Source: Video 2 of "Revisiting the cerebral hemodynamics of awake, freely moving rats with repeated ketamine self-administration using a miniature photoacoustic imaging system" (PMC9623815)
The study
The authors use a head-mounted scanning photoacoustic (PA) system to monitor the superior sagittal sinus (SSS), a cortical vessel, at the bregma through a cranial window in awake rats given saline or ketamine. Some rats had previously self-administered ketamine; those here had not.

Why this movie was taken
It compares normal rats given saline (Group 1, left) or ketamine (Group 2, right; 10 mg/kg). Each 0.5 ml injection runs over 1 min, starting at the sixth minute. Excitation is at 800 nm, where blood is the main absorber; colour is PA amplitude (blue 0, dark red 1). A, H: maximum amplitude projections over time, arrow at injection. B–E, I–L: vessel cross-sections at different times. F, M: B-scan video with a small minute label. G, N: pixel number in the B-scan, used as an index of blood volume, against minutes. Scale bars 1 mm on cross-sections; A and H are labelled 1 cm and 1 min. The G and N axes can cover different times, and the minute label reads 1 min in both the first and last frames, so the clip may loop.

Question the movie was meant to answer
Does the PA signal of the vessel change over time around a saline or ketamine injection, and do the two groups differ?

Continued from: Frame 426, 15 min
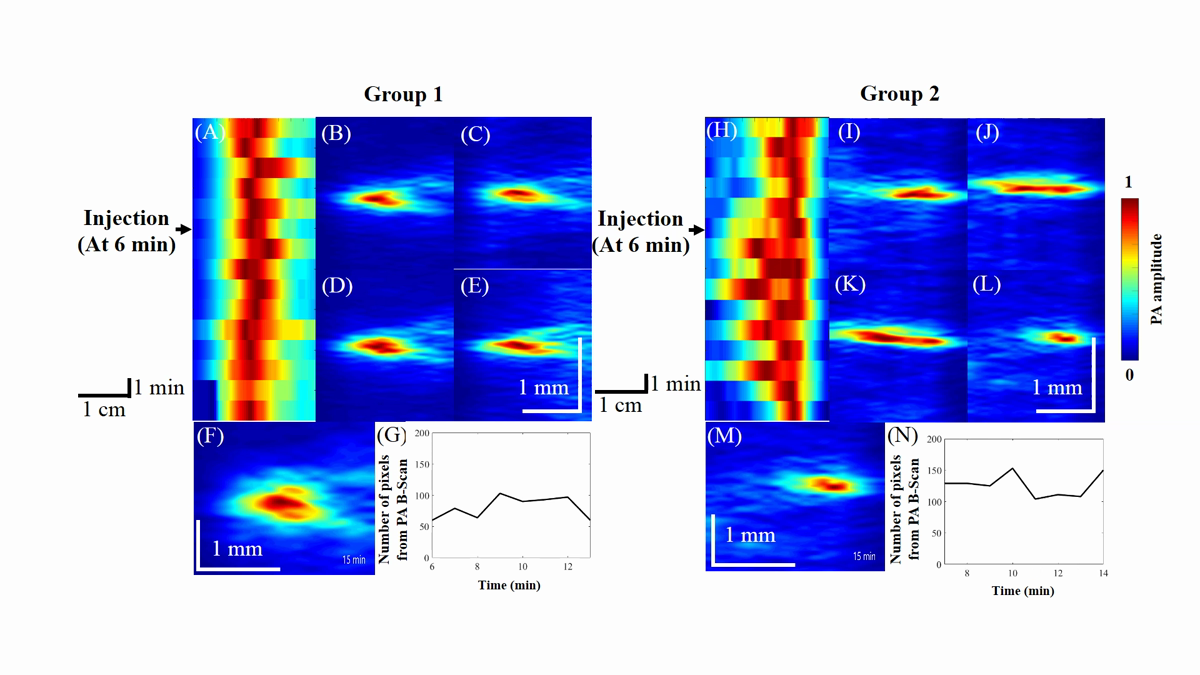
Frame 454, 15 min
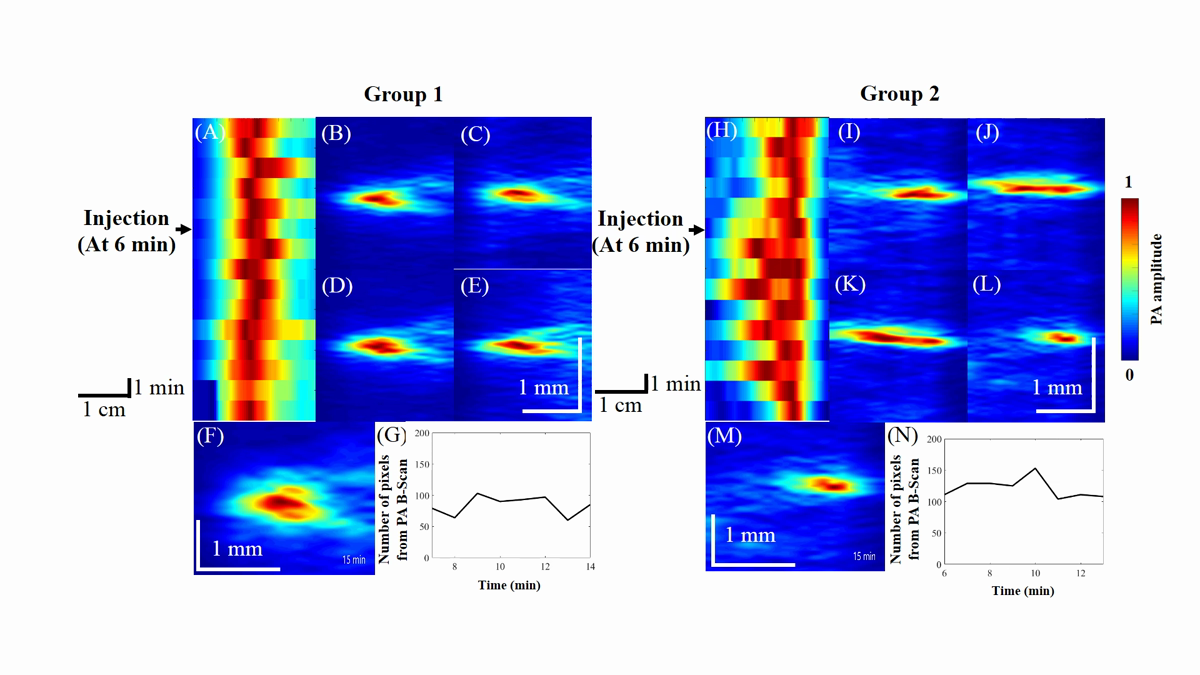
Neither rat's sinus visibly fills or empties over this interval. Both hemoglobin profiles hold at the 15 min label, nine minutes after injection began, so the ketamine rat's small core neither recovers nor shrinks further within this one displayed scan.

The replaying saline plot again reaches minute 14, where its index rebounds from about 60 to 85, while the ketamine plot now stops at minute 13, near 108. My earlier remark that both indices finish near their starting values therefore depended on stopping at minute 13; with minute 14 included, both end roughly 40% above minute 6. A late rise in both animals points away from a ketamine-specific increase in cortical inflow and toward shared awake variability, such as arousal, breathing or movement. Neither plot has shown minute 15, so the ketamine rat's contracted profile still has no matching count, and real venous emptying cannot be separated from a shifted scan plane.

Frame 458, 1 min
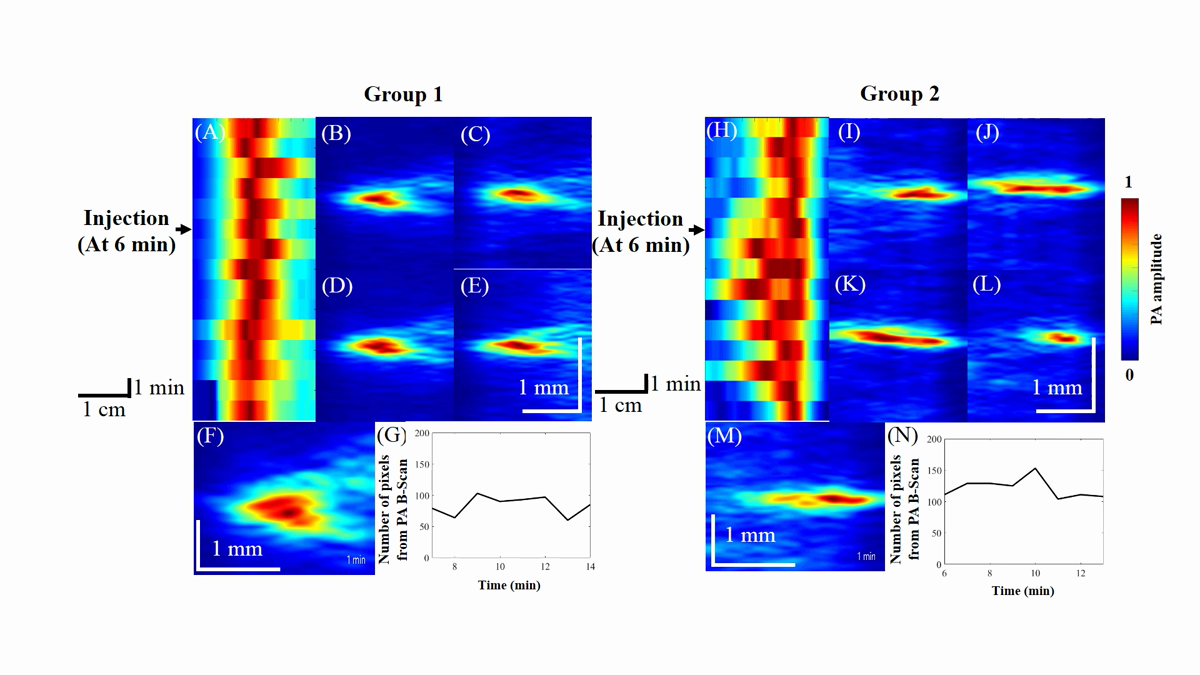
The movie has looped back to baseline minute 1, so the ketamine rat's sinus has not suddenly refilled: its long band was recorded before injection. The jump does allow a direct start-to-end comparison. Nine minutes after injection began, the ketamine rat's hemoglobin signal is a compact spot, about 0.7 mm long against 1.4 mm at minute 1. The sinus therefore shows no lasting distension at the end. Fading of any drug-driven rise in inflow could explain a return toward baseline but not a profile half the baseline length. Lower venous pressure could, as could a tilted scan plane or rescaling.

The saline rat offers no matching end point, because its minute-15 profile repeats the minute-6 scan; that scan's strong core is smaller than at minute 1, so the profile had already drifted by the injection minute. The plots stop before minute 15 and cannot test either difference. With one record shown per treatment, both vessels vary over time, but a ketamine-specific change in sinus blood remains suggestive at most.

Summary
The superior sagittal sinus is a midline dural vein draining the cortex. Its blood content depends on cortical inflow, venous pressure and intracranial pressure. At 800 nm, the photoacoustic signal mainly follows total hemoglobin, but every scan here reaches the top of its scale, so the profiles probably show where blood lies more than how much there is.

Before injection (minutes 1–5), both rats' profiles already changed. The saline rat's pixel index went from about 53 at minute 3 to 121 at minute 4. After injection, it moved between about 60 and 103, averaging close to baseline, and its profile width averaged the same as before. Its profiles labelled minutes 14 and 15 repeat the minute-4 and minute-6 scans, so its sinus is newly shown only to minute 13.

The ketamine rat's signal averaged about 1.3 mm long before injection and 1.5 mm over minutes 6–13, longest (1.7–1.8 mm) at minutes 7, 9 and 13. By minute 15 it was a 0.7 mm spot. Its index rose from about 110 at minute 6 to 153 at minute 10, fell to 104 at minute 11, then reached 150 at minute 14. From minute 6 to 13 its sinus also lay about 0.2 mm shallower than before and was mostly tilted, so the broadening coincides with a changed position.

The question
The movie answers this partly. The signal clearly changes over time in both rats, but saline shows no sustained rise beyond baseline. Ketamine is followed by broader signal in most post-injection rows of its summary map, narrowing at the end, which is the best evidence for a group difference. A response is plausible: in other awake rats, 10 mg/kg intravenous ketamine raised cortical blood volume, peaking at 3–5 min and lasting over 50 min (PMC10828511). The sinus signal here was neither steady nor lasting.

The broadening begins as the infusion starts, together with the depth shift, and vanishes when the sinus returns to its baseline depth at minute 14. Movement of the head or probe is therefore a strong alternative. The ketamine plot never shows pre-injection counts, and profile size does not reliably follow the index at matched times or with a one-minute offset. In the group's earlier work, awake rats ranged from 58 to 148 pixels (PMC8615926), which covers nearly all values here. With one record shown per treatment, a ketamine-specific increase in sinus blood is suggested, not established.

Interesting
1. The ketamine rat's sinus shifted about 0.25 mm in depth at the injection minute, returned at minute 14 and jumped back at minute 15. Outward swelling of the brain is possible, but such abrupt reversals favour head or probe movement; moderate confidence. A fixed landmark in each scan, with an accelerometer, would separate these.

2. From minute 9 to 14, that rat's signal alternated between long bands (9, 11, 13) and shorter ones (10, 12, 14), changing mostly at one edge. A tributary vein filling, slow venous pressure waves or undersampled faster rhythms are possible, but an obliquely cut, rocking scan plane is likelier; low confidence in physiology. Faster volumetric imaging with breathing and arterial pressure records would tell.

3. The saline rat's index more than doubled between minutes 3 and 4, without injection. Body movement and arousal drive much of the spontaneous blood volume signal in other awake rodents (PMC8802326) and could contribute. I am confident in the plotted fluctuation but unsure of its cause. Pupil and muscle recordings, motion correction and longer baselines in more rats would test this.

